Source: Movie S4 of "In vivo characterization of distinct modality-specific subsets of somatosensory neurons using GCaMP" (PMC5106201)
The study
The authors use genetically encoded calcium indicators to follow the activity of mouse dorsal root ganglion (DRG) sensory neurons, in culture and in anaesthetised animals, and ask which kinds of stimulus individual neurons respond to.

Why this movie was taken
It is part of the tests of indicator sensitivity in culture. DRG neurons from heterozygous Pirt-GCaMP3 mice (GCaMP3: brighter when calcium rises) were dissociated and kept 15 to 40 h on coated coverslips. By the methods, a neuron is held at −60 mV by perforated patch clamp and given a train of 50 action potential-like pulses (2 ms, −60 to +50 mV), here at 10 Hz, so the train should last about 5 s; companion movies use 0.5 and 1 Hz. Single greyscale fluorescence panel, inverted microscope, 40× oil objective. 46 frames, originally one per second (about 45 s), played faster. No clock, scale bar or labels are visible in the supplied frames; the stimulated cell is not marked and the train's start time is not given.

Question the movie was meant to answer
Does GCaMP3 fluorescence change with a 10 Hz train of pulses, and if so where, when and how?

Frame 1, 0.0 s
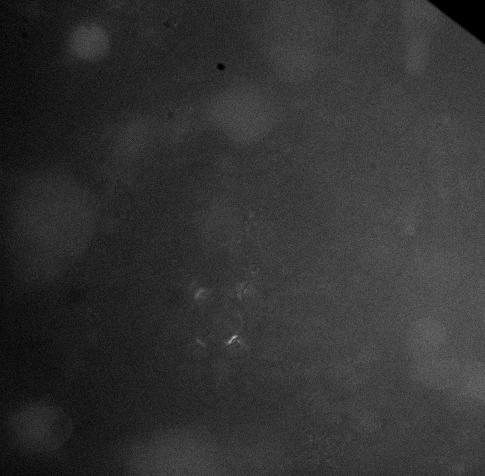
These are dissociated mouse sensory neurons, now round cell bodies cut off from their peripheral and central axons, with the Pirt locus driving GCaMP3 in most DRG neurons. Each depolarising pulse should open voltage-gated calcium channels in the soma membrane, mostly high-threshold types. Calcium enters during the pulse and as a tail current on repolarisation, and release from the ER may add to it. Buffers, membrane pumps and exchangers, ER uptake and mitochondria then clear it over seconds. A 2 ms pulse admits little calcium, but pulses 100 ms apart should arrive faster than clearance, so calcium should build up through the train. Because the clamp sets the voltage, the test bypasses sensory transduction and asks only whether this calcium load is enough for GCaMP3 to report.

The neurons appear to be at rest. Several rounded, blurred bodies, probably somata of different sizes lying out of focus, stand only slightly above background, as expected if little GCaMP3 is calcium-bound at resting levels, typically near 100 nM. Differences in brightness between them could reflect expression, size or focus as much as calcium. The small, sharp bright flecks are probably debris or cell fragments. Nothing yet identifies the clamped neuron, and one frame cannot show whether the train has begun.

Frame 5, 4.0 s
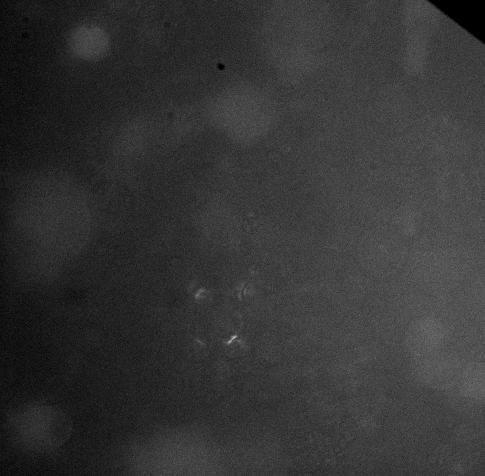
The neurons stay at rest: no soma brightens or dims relative to the rest of the field over these 4 s, so GCaMP3 reports no detectable calcium rise in any of them. The whole field gains about 3%, empty areas included, which is illumination rather than calcium. Influx and extrusion are probably balanced at the resting level. The neurons also show no spontaneous transients, although dissociation is itself an axotomy that could make some of them excitable; single spikes could still fall below GCaMP3's detection limit, and so could brief signals at one frame per second.

If the train had begun at the start, about 40 pulses would already have been delivered, and their calcium should have begun to accumulate. This stretch is therefore more likely the pre-stimulus baseline, though a train too weak to detect is not excluded.

The earlier reading of the sharp flecks as debris should be loosened: they stay fixed around a faint rounded outline, so they may mark the edge of a dim, in-focus cell. Whether that is the clamped neuron is still a guess.

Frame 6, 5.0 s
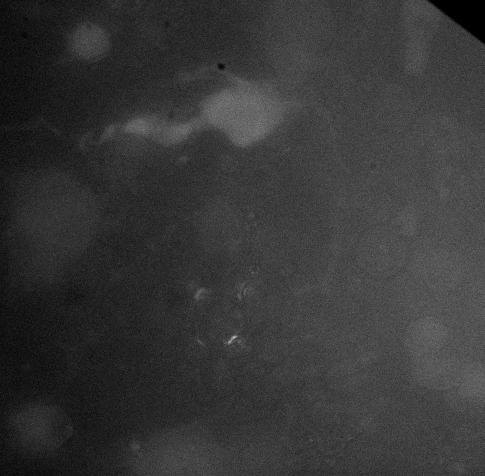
One neuron now takes on a large calcium load along its whole length. Within a single 1 s interval, GCaMP3 brightens throughout its soma, along a beaded process, and in a long, thin, branching fibre that leaves the opposite side of the soma and runs about six soma diameters, while the cell bodies of its neighbours show no rise. The flecks stay fixed and equally sharp, which argues against a focus shift. This is probably the clamped cell, with its train starting between 4 and 5 s, so at most about 10 pulses have arrived. The stimulus was not marked, and a spontaneous discharge is not excluded.

The far branches light up in the same frame as the soma. Buffered calcium diffuses too slowly to travel that distance in 1 s, so calcium probably entered locally. The somatic pulses likely triggered spikes that escaped the clamp, travelled along the neurites and opened channels on the way, and a high surface-to-volume ratio favours a strong rise there.

The quiet first 4 s now reads as baseline, and the fleck-edged outline is probably not the clamped neuron.

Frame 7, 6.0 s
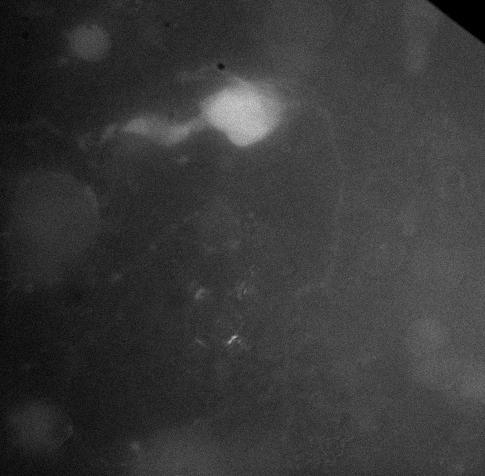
The neuron's soma is still accumulating calcium, while its beaded process has nearly levelled off. The somatic GCaMP3 rise more than triples between 5 and 6 s, overtaking that of the swellings, which had gained more than the soma a second earlier. If the train began between 4 and 5 s, about 10 to 20 pulses have now arrived, and influx still outpaces clearance in the soma.

The order fits geometry: a thin process has more membrane per volume, so it probably fills early and reaches a balance between entry and extrusion, whereas the bulky soma needs more pulses. GCaMP3's cooperative calcium binding would also steepen the somatic rise. Indicator saturation or failing spikes in the process could produce the same plateau.

The neuron's fine arbor now shows clearly. A branch from the tip of the beaded process reaches a large neighbouring soma and follows its rim, with one thicker stretch that is still brightening, and beaded strands run on past other cells. The neighbour's cell body stays dark inside this outline, so the rim signal probably belongs to the active cell's neurites wrapped around it, not to a response of the neighbour. The calcium rise therefore stays confined to one neuron, as direct clamp stimulation predicts.

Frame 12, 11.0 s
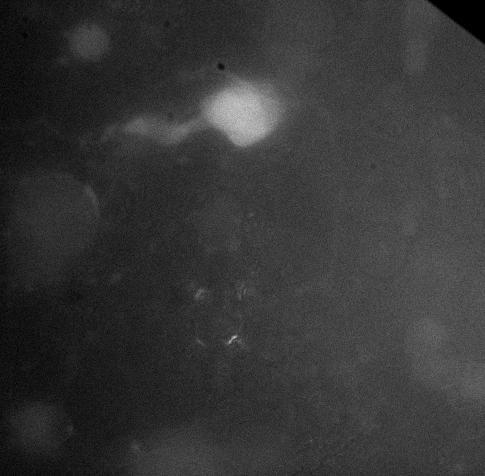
The neuron holds a calcium plateau, then begins to clear it, thinnest parts first. GCaMP3 in the soma climbs slightly more to about 8 s and stays within about 2% of that level to 10 s, so calcium entry and removal are probably close to balance, although indicator saturation could hide a further rise. The beaded process stays lit but slips slightly rather than climbing with the soma.

Between 10 and 11 s, the long curved fibre loses roughly 40% of its calcium signal, the beaded process about 12%, and the soma about 10%. This fits a 5 s train that began between 4 and 5 s and ended between 9 and 10 s. Thin neurites have much membrane per volume, so pumps can empty them quickly; the soma has more calcium to clear, and mitochondria may be releasing stored calcium back. The curved fibre's fading with the train supports its being a neurite of this cell.

The neurites around the large neighbour behave the same way: the fine strands drop by about a quarter, while the thicker stretch on its rim, which kept brightening until 10 s, loses less than a fifth. The cell bodies of the neighbours show no response of their own.

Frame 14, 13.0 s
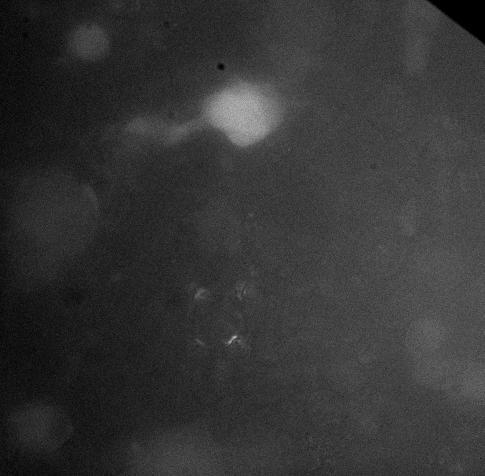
The neuron is now removing calcium from all its compartments, with no sign of fresh entry. GCaMP3 in the soma gives up about 17% of its remaining rise from 11 to 13 s. The beaded process loses about a third over its swellings and the stretch next to the soma, and more than two thirds at its thin far end, which sinks almost into background. The fine neurites lose half or more, and those around the large neighbour fade except for the thicker stretch on its rim. The unchanged flecks and neighbouring cell bodies argue against a focus or illumination change.

The rate of loss follows thickness, from fine branch to swelling to soma, which fits the surface-to-volume explanation, although a swelling also holds more indicator and so stays visible longer. GCaMP3 gives up half its calcium in about 0.5 s at 20 °C in solution (PMC4630588), so a soma still bright 3 to 4 s after the inferred end of the train probably still holds raised calcium. Slow extrusion and mitochondrial calcium release could both sustain it; if the indicator was near saturation, the early fall in calcium would also be under-reported.

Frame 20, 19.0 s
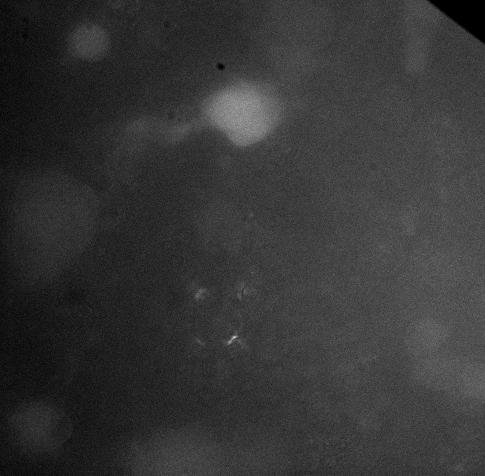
The neuron has entered slow recovery: its soma keeps exporting or sequestering calcium, while its process has given up most of its load. GCaMP3 in the soma declines gradually and fairly evenly across the cell body from 13 to 19 s, with no rebound to suggest renewed firing, yet it remains far above the neighbours about 10 s after the inferred end of the train. The beaded process fades mainly until about 16 s, then changes little, leaving a faint trace near the soma.

This decline is too slow to be set by GCaMP3 unbinding alone, so it probably tracks calcium itself. In other DRG work, mitochondria take up calcium during large loads and release it slowly, prolonging recovery; that could explain the somatic tail, but slow pumping against strong buffering would look the same. Perforated patch should leave the cell's own proteins and organelles in place, so clearance is probably near native. Most neighbours stay steady, arguing against bleaching as the main cause.

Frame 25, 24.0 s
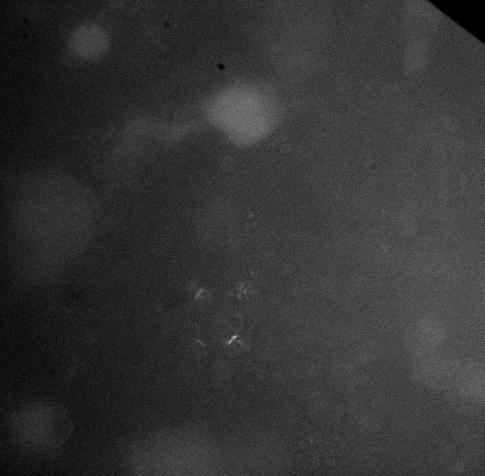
The neuron clears calcium faster in this interval than in the last one. Somatic GCaMP3 falls evenly across the cell body from 19 to 24 s, losing about 45% of its remaining rise at nearly 5% of the peak per second, against about 3.5% from 13 to 19 s. Roughly 30% of the peak rise remains about 15 s after the inferred end of the train. The stretch of process next to the soma falls in step with it, while the outer swellings lose about a quarter of what little they had left.

The soma has thus dropped quickly after the train, slowed to a shoulder, and sped up again. In other sensory-neuron work such a shoulder is taken as mitochondria returning calcium they took up during a large load (PMC3481352), so the faster fall here may mean that they are running out, leaving pumps less opposed. Alternatively, calcium may have dropped into the steep part of GCaMP3's cooperative binding curve, where a small loss dims the indicator strongly; fluorescence alone cannot separate these.

The process still holds a small residual load, although part of the light beside the soma is glow from the cell body. Neighbours and flecks remain steady, again favouring clearance over bleaching or focus drift.

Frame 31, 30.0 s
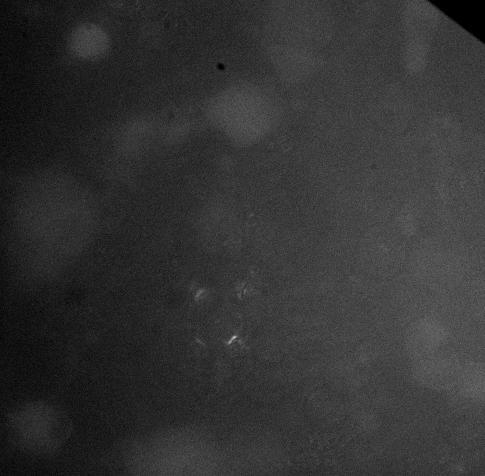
The neuron's soma has now cleared most of its remaining calcium signal and is nearing rest about 20 s after the inferred end of the train. GCaMP3 falls evenly across the cell body from 24 to 30 s, from about 30% to 6% of its peak rise, and the steps become smaller from about 26 s onward. The soma ends only modestly brighter than before the train.

Pumps probably now outpace any return of calcium from mitochondria. The signal may flatten before calcium does, because cooperative binding leaves GCaMP3 insensitive to small excesses near rest, so a residual load could go unseen.

The swellings of the process give up about a third of their small remaining rise, more slowly than the soma, so most of their faint light is resting indicator but a little is still calcium. The link to the soma fades more, partly because less glow spreads from the cell body. Neighbours stay steady and no rebound appears, so one train has produced one largely reversible response.

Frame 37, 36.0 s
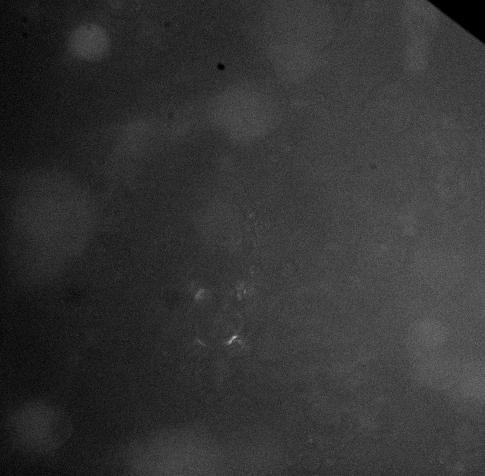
The neuron removes the last somatic calcium that GCaMP3 can readily report. The soma dims from 30 to 36 s in ever smaller steps and is back at its pre-train brightness by about 35 s, some 25 s after the inferred end of the train. The slowing is expected as calcium nears rest, because extrusion slows as the excess shrinks and cooperative binding makes GCaMP3 insensitive to what remains. A weak leak of calcium from mitochondria could persist unseen.

The swellings of the process now lag behind the soma: they keep a small rise above their own rest level when the soma has lost its own. Thin branches emptied first, but these thick, bead-like stretches are slow, so thickness or local stores, perhaps packed mitochondria, probably matter as well as membrane area. The neighbours and flecks hold steady, so bleaching or focus drift is unlikely to explain most of the decline. No soma brightens again, so the neuron shows no detectable after-discharge.

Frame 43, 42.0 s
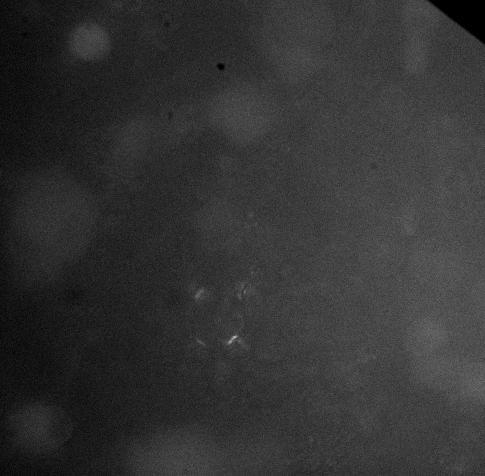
The neuron's soma is at its resting calcium level, with little left for GCaMP3 to report, while the swellings of the process lose the last of their small excess. From 36 to 42 s the soma dims by only about 1%, ending slightly below its brightness before the train, which mild bleaching could explain as well as a slightly lower resting calcium. The swellings sink slowly to their own rest level by about 42 s, roughly 32 s after the inferred end of the train. Residual influx and extrusion are probably back in balance in both. A small excess could persist unseen, since GCaMP3 responds weakly near rest.

Neighbouring somata show no transients, and the stimulated cell does not brighten again. The neuron has therefore made one somatic response that rose within a few seconds and took roughly 25 s to decline. That asymmetry suggests entry through voltage-gated channels during the train, followed by much slower clearance, although this movie does not identify the channels or transporters involved.

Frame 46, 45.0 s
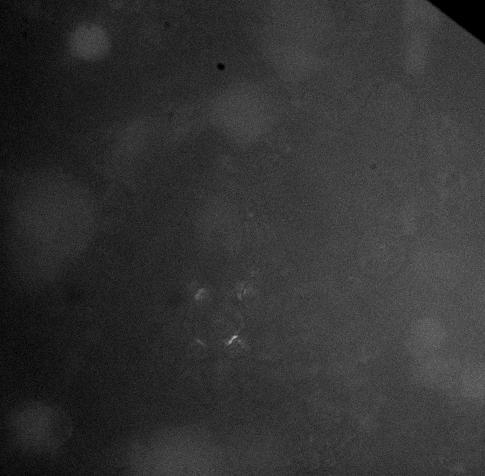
The neuron shows no further measurable clearance: between 42 and 45 s its soma and process change no more than the frame-to-frame flicker. Calcium entry and removal are therefore probably back in near balance about 35 s after the inferred end of the train, although GCaMP3 could miss a small remaining excess. Neighbouring somata also stay quiet.

Taken together, one neuron answered what was very probably the 10 Hz train with a single, reversible calcium rise. The rise appeared within about a second in soma, process and distant branches, peaked later in the soma, and faded first from the thin neurites and last from the swellings of the process. Smooth summation fits pulses arriving faster than calcium is cleared, but one frame per second cannot resolve the calcium added by each pulse. Near-complete recovery argues against lasting calcium overload. In the companion movies the same neuron, alone in the same field, responds to slower trains, with a small flickering rise at 0.5 Hz and a larger smooth one at 1 Hz, which supports its being the clamped cell.

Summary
A depolarised sensory neuron admits calcium through voltage-gated channels, then buffers, pumps and organelles remove it more slowly. GCaMP3 reports the balance. From 0 to 4 s all neurons were at rest; the neuron that later responded was a faint soma resembling its neighbours. Between 4 and 5 s this neuron, very probably the clamped one, took up calcium within one frame in its soma, its beaded process and a long branching fibre. The process soon levelled off, while the soma more than tripled its rise by 6 s, reached a plateau at about 8 s and held it to 10 s. From 6 s its fine neurites also outlined a large neighbour, whose own cell body stayed silent. That timing fits a 5 s train starting between 4 and 5 s. From 10 s the thin branches faded first, and the process lost most of its signal by about 16 s. The soma fell, slowed to a shoulder from about 14 to 18 s, then fell faster until about 26 s and was back at its starting brightness by about 35 s; the swellings of the process followed by about 42 s.

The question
Yes: GCaMP3 fluorescence changed strongly, in one neuron's soma and throughout its neurites. It was absent at 4 s, present at 5 s, near its plateau from 7 to 10 s, and decayed over roughly 25 s in the soma, with half the rise gone by about 20 s. The peak was about 2.7 times the somatic resting brightness, background included. The rise was smooth, but one frame per second cannot separate pulses 100 ms apart. Neither stimulated cell nor train onset is marked, but the companion movies narrow the cause: the same soma, alone in the same field, responds for about 100 s at 0.5 Hz and 50 s at 1 Hz, as 50 pulses predict. Its peak rise over rest is about 12%, 38% and 175% at 0.5, 1 and 10 Hz, so the signal grows steeply with frequency. At 0.5 Hz it flickers with a 2 s period, so single pulses can be seen. This is one cell, and display scaling may differ a little between movies.

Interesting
1. Calcium rose in branches about six soma diameters away within one frame, and those branches emptied first. Spikes that escaped the clamp probably drove local entry. The order is clear; the cause is moderately likely. Fast line scans with and without tetrodotoxin would test spike involvement, though resistant sodium channels may need blocking too.

2. Somatic decay has a shoulder: about 3.5% of the peak per second from 13 to 19 s, then nearly 5% from 19 to 24 s. In sensory neurons a shoulder is taken to show mitochondrial buffering, and the plasma membrane calcium pump is considered the main exporter (PMC3481352). GCaMP3's cooperative binding could also bend the curve. It is unlikely to explain everything: from the same small rise over rest, this soma takes about 2 s to halve, against about 1.4 s after the 1 Hz train, so the heavier load seems to leave a slower source of calcium. A ratiometric dye and block of mitochondrial uptake or release would test this.

3. The active cell's neurites appear to wrap a large neighbour and run as beads past others. A line joins the process tip to the neighbour's rim, and the rim brightens and fades with this cell while the neighbour's interior does not, so focus shift or scattered light is unlikely. I am fairly sure these are neurites of this cell; whether they make functional contacts is unknown. Filling the clamped cell with dye and confocal imaging would test this.

